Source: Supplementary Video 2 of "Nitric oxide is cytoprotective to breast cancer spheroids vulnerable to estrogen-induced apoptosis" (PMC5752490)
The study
The authors grow 3D clusters from human MCF7 breast cancer cells of a line vulnerable to estrogen-induced apoptosis, before or after exposure to 17β-estradiol (E2), and test how the clusters respond to a nitric oxide donor.

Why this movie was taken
It is part of the basic description of the culture system. Cells, probably E2-treated, were seeded in an array of non-adherent hydrogel microchambers, a mean of about 15 cells per chamber in the study, and left in culture. Bright field, one panel, no fluorescent marker; each group of cells sits in its own microchamber. No nitric oxide donor is expected if this is Video 2. Frame interval and duration are not stated, and no clock is visible. Scale bar 0.2 mm (bottom right).

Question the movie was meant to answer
What do the cells in each microchamber do over time, and how does the shape and arrangement of each group change?

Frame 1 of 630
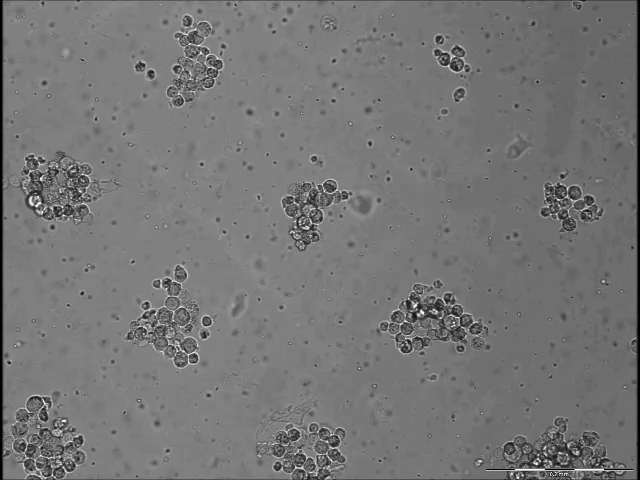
These are human MCF7 breast cancer cells, an estrogen-receptor-positive epithelial line, settled in separate groups on non-adherent hydrogel. Because the gel offers integrins little to grip, the cells can neither spread nor crawl well, and their main available anchorage is one another. In other MCF7 cultures, E-cadherin joins neighbours on contact, then cortical actomyosin tightens the junctions and rounds the group into a spheroid. This variant can also be driven into apoptosis by estradiol, so if these cells were E2-treated, cohesion and death may compete within each group. The movie can show which prevails, and whether group size matters.

At this point the cells have gathered but not compacted. Nearly every cell is still a sphere, roughly 15–25 µm wide, with its own sharp outline, touching neighbours at small contacts and leaving gaps, so cortical tension still dominates over adhesion. The groups are mostly flat and irregular, with chains and stragglers at their margins, and they range from about half a dozen cells to well over twenty. Some cells are pale and grainy with weak edges, and smaller bodies lie among them; these are probably dying cells and fragments, perhaps from dissociation and seeding, but bright field alone cannot establish apoptosis or its cause.

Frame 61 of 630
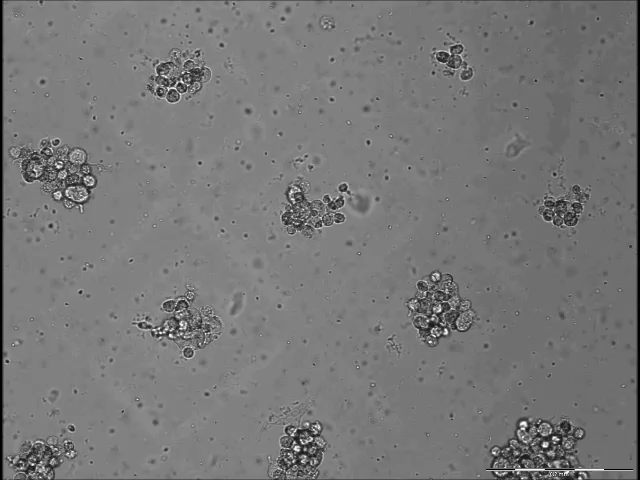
The cells are now pulling themselves together: flat, gappy sheets are becoming shorter, thicker piles. Only three separate exposures cover this interval, each held on screen, so the movie's jumps come from sparse sampling and the speed of gathering cannot be read. The cells barely rearranged between the first two exposures and had regrouped by the third. The triangular group right of centre has drawn into an upright, rounder mass, its footprint smaller by about a quarter, and the upper-left group by about a fifth. Cells overlap more, and the smallest group has gathered in the cell that lay apart from it. Probably E-cadherin contacts are widening and actomyosin is shortening them; background specks moved only about 4 µm, so a shift of the whole field does not explain the regrouping.

Compaction is incomplete, since most cells keep round outlines and the central group still trails an arm and covers as much gel as before. Fragments now lie outside several groups, as if weakly adhesive dead material were being left behind or shed. A few bodies, notably in the leftmost group, reach about 30–40 µm; they may be swollen cells, tightly joined pairs or one cell inside another, and bright field cannot tell which. Cohesion is therefore advancing alongside probable cell loss.

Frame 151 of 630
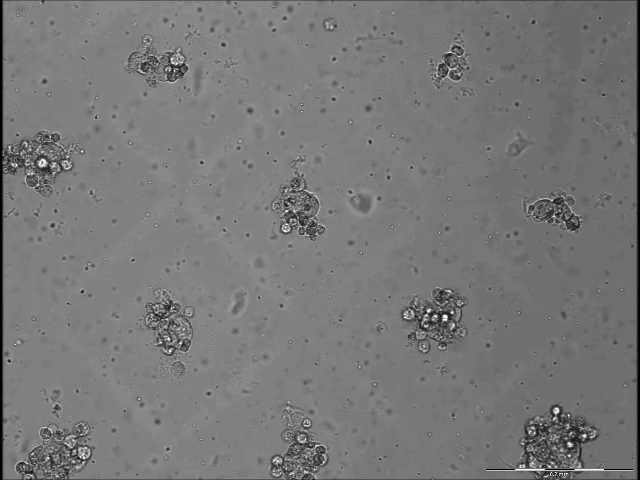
Neighbouring cells are now merging outlines into smooth-edged domains within most groups. The central group holds one about 50 µm across, and the group below and to its left a similar one. Probably cadherin contacts have widened until junctional tension flattens cells against each other under a shared surface, though a single view cannot show how lasting these domains are. Some of the large bodies I noted earlier were therefore probably tightly joined cells. The footprints of these two groups shrink by about a quarter.

Rounder cells and grainy bodies remain bunched outside the domains, perhaps because they adhere less strongly. Whole groups turn and reshape from exposure to exposure while surrounding specks stay put, which favours cell-generated forces over fluid drift. The smallest group reshuffles its few cells without forming a core.

Beside the lower-left-centre group, a round body about 20 µm wide sits inside a thin, clear envelope that widens from about 36 to 44 µm; then the envelope is gone, leaving a cloud of granules around a body that has turned pale. If it is one object, a dying cell probably swelled and lost its membrane, and it shows directly how a cell can leave granular debris. The trigger is not shown. The nested look could also be one cell engulfed by another, since MCF7 cells deprived of matrix do this in other work (PMC12524069).

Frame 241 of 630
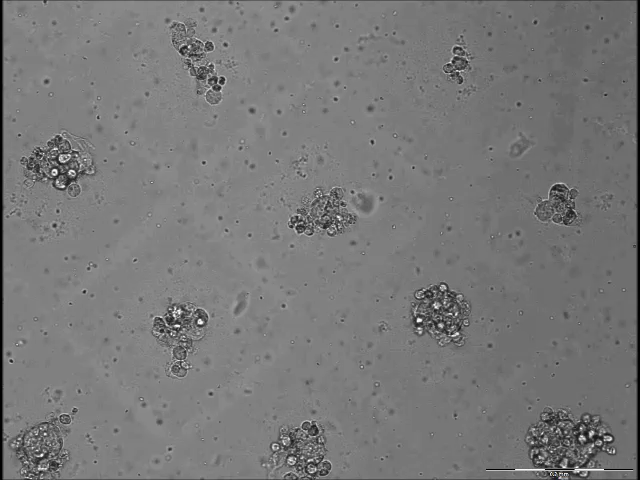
Compaction now proves to be uneven and partly reversible, so the groups are diverging. The group right of and below the centre closes its ragged outline into a nearly round cluster about 80 µm across, and the right-hand group gathers into a few broad, smooth lobes. The upper-left group instead draws out into a chain over 100 µm long. The central group loses much of its smooth core, becoming wider and knobbly, although turning could partly hide that core.

Probably contacts keep forming and breaking under actomyosin tension: where adhesion is broad, tension rounds the group, and where it is narrow, cells slide into chains. Group size may help but does not decide it, since the small right-hand group compacts well.

The central group shifts and leaves more fine debris behind, consistent with continued cell loss. Below the lower-left-centre group, cells now bridge to the position of the pale body, so neighbours can still engage that material, whether living or dead.

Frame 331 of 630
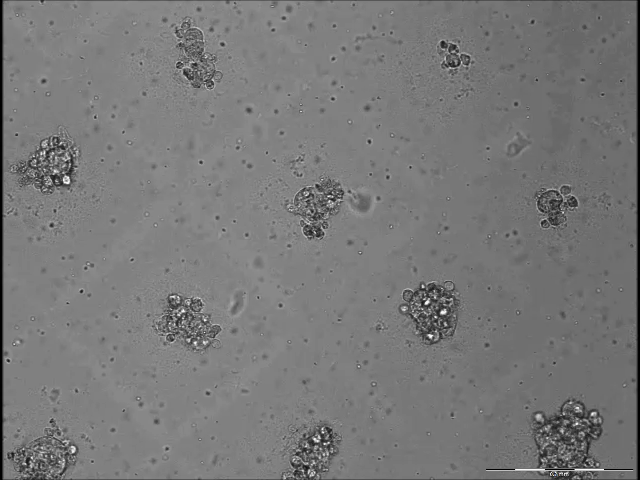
The groups keep remodelling without settling into fixed shapes, and cohesive cells are separating from looser ones within them. In the leftmost group, a smooth-edged core about 50 µm wide becomes distinct while rounder, grainy cells gather along its opposite flank. This is what unequal adhesion would produce: strongly joined cells share a tense surface, and weakly joined or dying cells are pushed to the margin.

The central group shows a smooth domain again, so its apparent loss was at least partly turning or temporary. The upper-left chain shortens, stretches out, then shortens again, so I overstated the divergence between groups. The lower-left-centre group swings its tail sideways and folds it into the main mass, probably through contractile cells pulling on their junctions.

Fine granular halos now spread around several groups, including the smallest. Their position suggests material shed by the cells, consistent with continuing death, though secreted or settled material could look similar. Loss and cohesion therefore still run together.

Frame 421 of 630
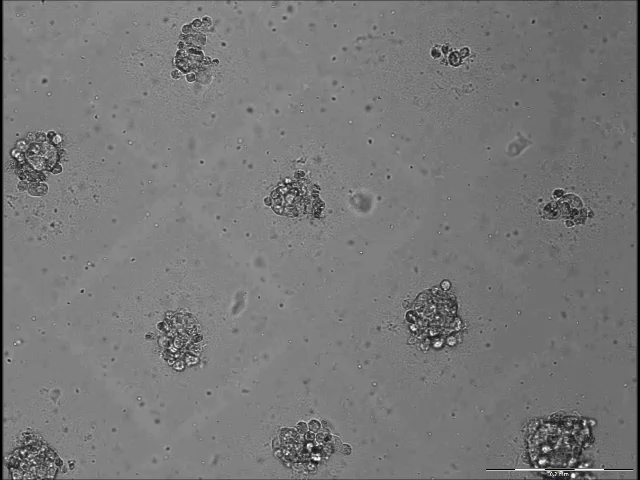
The cells keep sorting into cohesive cores with loose cells outside them, and whole clusters now seem to turn as units. The central group draws its trailing arm against its flank by mid-interval, leaving a smooth core about 50 µm wide with darker, rounder cells along one side. In the leftmost group, such cells now border much of the core.

In the lower-left-centre group and the one right of and below the centre, the smooth face moves progressively from the side toward the top while rounder cells end up below. That suggests rotation, though local reshuffling could look similar. Surrounding specks stay put, which argues against drift. Other epithelial spheroids rotate by crawling on matrix; on this gel, unbalanced pulling between neighbours is a likelier guess.

The upper-left group bends and straightens but stays elongated, and the smallest lines up its few cells without forming a core. Granular halos persist, with no clear new death.

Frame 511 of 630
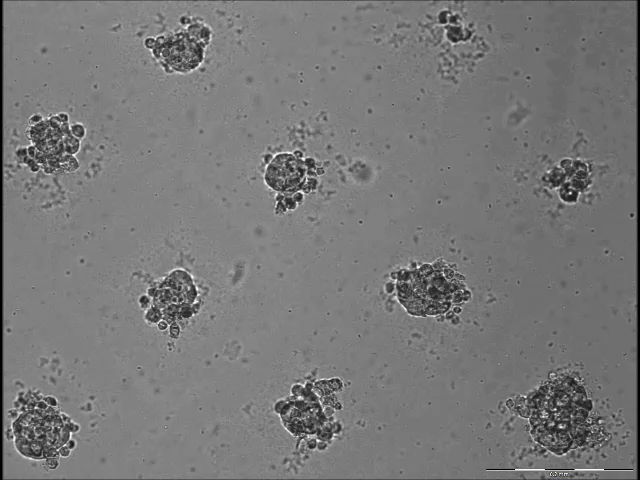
The cohesive cells appear to gather into rounder bodies, and even the long-stretched upper-left group joins them. It folds up early in the interval, then closes into a compact mass with a smooth lower surface and a few round cells on its opposite side. Probably its narrow contacts finally widened enough for junctional tension to round it. The central core is now almost circular, about 60 µm wide, with small, darker cells outside it, many in a separate clump that slid beneath it. In the group right of and below the centre, loose cells likewise crowd one flank. The small right-hand group instead loses its smooth lobes and becomes a knot of round cells. The last exposure was taken at a different focus that darkens cells and brightens edges, so part of its sudden smoothness may be optical.

Coarser fragments thicken around most groups before that focus change, including around the few cells of the smallest group, suggesting continued shedding, perhaps from dying cells.

Between the last two exposures every group, halo and background speck is displaced together by about 40 µm; that is a stage shift, not cell migration.

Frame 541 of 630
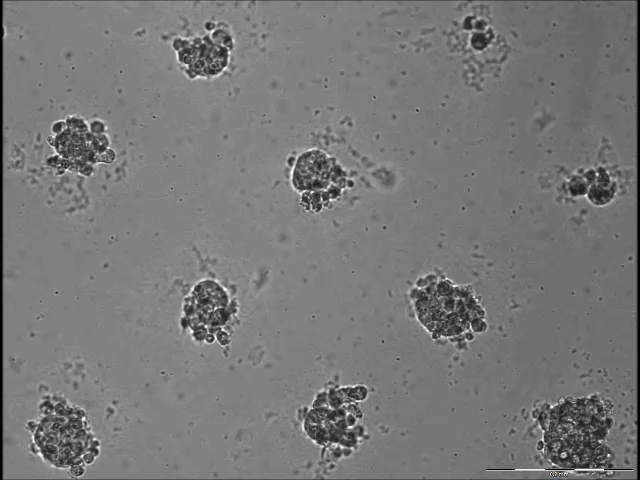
The cells are tightening their clusters again, and the right-hand group shows how reversible this is: its knot of round cells closes into two smooth lobes, the larger about 40 µm wide. Probably neighbours re-widened their contacts until junctional tension hid their outlines, though turning could have brought a smooth face into view. The central group draws its separate clump of darker cells up against the core, closing most of the gap. Those cells therefore still adhere to the core without merging into it, as expected of weaker adhesion.

The upper-left group stays compact, so its folding has lasted so far. The smallest bunches its few cells more closely, still without a core. Fragment halos persist, with no clear new death.

The whole field, background specks included, is again displaced together, by about 34 µm; this is another stage shift, and only changes within each group reflect the cells.

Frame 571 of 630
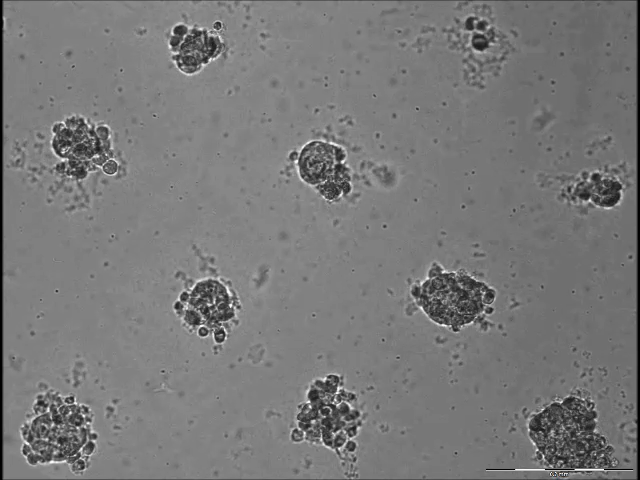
Most clusters are tightening, but not in step. The group right of and below the centre closes into a smooth oval about 100 µm wide, with only a few round cells left at its rim. The loose cells crowding its flank were probably taken in as contacts widened and surface tension smoothed the edge, though turning could have hidden some of them. In the central group, the clump of darker cells becomes denser and meets the core along a broad face, making a two-lobed body.

The lower-centre group does the opposite: it folds in its upper arm but loses its smooth lobe, becoming a knobbly pile of round cells. Junctions there probably loosened, so cohesion is still reversible this late. The upper-left group stays compact but leaves one round cell apart, and the leftmost pushes a bright-rimmed sphere to its margin. Either cell could be detaching, dividing or dying. The smallest still forms no core.

Correction: the central clump's tightening means I read its weaker adhesion too firmly; it may simply compact later.

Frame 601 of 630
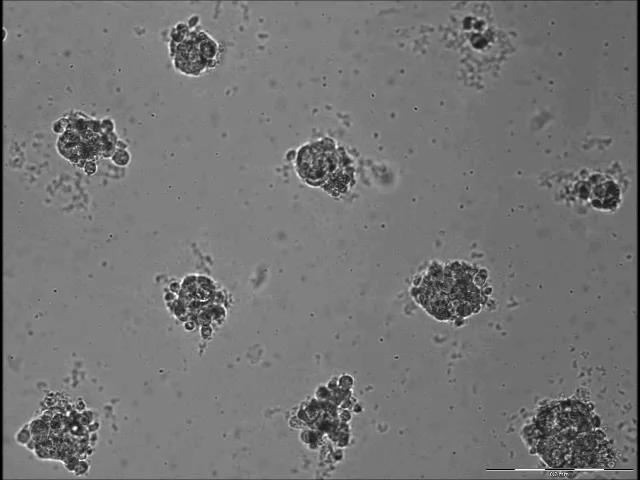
The clusters keep exchanging tight and loose states, so compaction still has not locked in at the movie's last separate exposure. The central group gains most: its darker clump swings partly round the core and flattens against it, making the two-lobed body closer to a continuous oval. This supports late joining, although outlines still separate the two parts.

The group right of and below the centre becomes rounder and keeps a fairly smooth lower edge, while individual cells bulge along its upper side. Junctions there may have relaxed, or the group turned. The lower-centre group stretches into a tilted pile with round cells extending from its top, and the lower-left group is pulled into a blunt point.

The lower-left-centre group moves about 14 µm past neighbouring specks and the leftmost about 17 µm, while the smallest moves no more than 2 µm. Such unequal motion within one field is consistent with cell-generated pulling rather than a stage shift. The upper-left group's separate cell is no longer apart and may have rejoined. The leftmost group's marginal sphere appears to remain attached, with no visible division or rupture. The smallest group barely changes.

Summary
These MCF7 cells can barely grip the hydrogel, so they build groups mainly by holding on to one another. Probably E-cadherin contacts widen and actomyosin tension rounds the shared surface, but neither molecule is labelled. The movie is 21 separate exposures, each held for about 30 frames, with no clock; frame numbers give order, not speed.

At frame 1 the cells were round and loosely touching in flat, irregular groups. By frame 61 they had piled up, and by frame 151 several groups held smooth domains where cell outlines merged; four well-framed groups had by then lost about 20–37% of their footprint. Beside one group, a body in a swelling envelope (frames 91–121) gave way to a granule cloud and a pale remnant, probably a cell death. From frames 151 to 421 groups turned, stretched and refolded, while rounder cells stayed outside the smooth cores; granular halos thickened until about frame 481. By frame 511 the upper-left chain had folded into a compact mass, which persisted, although a focus change then also sharpened every edge. Between frames 541 and 601 the central group's outer clump flattened against its core, but the lower-centre group became a knobbly pile. Cohesion therefore increased overall but remained reversible, alongside probable cell loss.

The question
The movie answers this partly. Cells in each microchamber gather, pile up and form thicker, mostly rounder clusters, while repeatedly changing shape and leaving fragments around them. Frames 1 and 151 show flat groups becoming piles with smooth domains; frames 421 and 541 show cores with rounder cells outside; frame 601 shows central tightening but persistent irregularity elsewhere. The smallest group never forms a core.

The study's other spheroid-formation movie starts with smaller groups and ends differently: by its last frames they are smooth, round spheroids, their median width having grown from about 47 to 83 µm, with few fragments. The remaining four movies already begin with formed spheroids, so these two are probably the untreated and E2-treated pair. Which is which is not confirmed, and seeding differs, so the contrast cannot yet be credited to E2. Rates are unknown, and one focal plane cannot fully separate turning from remodelling.

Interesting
1. Smooth cores coexist with rounder outer cells here (frames 151, 421, 541), whereas the companion groups become mostly smooth. This could reflect unequal adhesion, tension or viability. I am confident of the pattern, not its cause, because the central clump later joined closely. Track labelled cells with E-cadherin and death reporters, then perturb E-cadherin or myosin II.

2. Whole groups seem to turn and switch between smooth and knobbly states (frames 151–601), and at the end neighbouring groups move by different amounts, about 2 to 17 µm, in a nearly still field. Unbalanced pulling between neighbours could drive this without matrix crawling. I am moderately confident of active movement, but less so of true rotation. Use nuclear labels and light-sheet tracking, with and without blebbistatin, alongside beads to measure drift.

3. Fragment halos thicken from about frame 241 to 481, before the focus change, and one envelope appears to break into granules (frames 121–151). Dying cells are the likely source, but the nested body could also be a cell engulfed by another, as MCF7 cells deprived of matrix can do in other work (PMC12524069). I am fairly sure of the halos, but unsure of the death route. Label two cell populations in different colours, with caspase and membrane-permeability reporters, and seed defined cell numbers with and without E2.

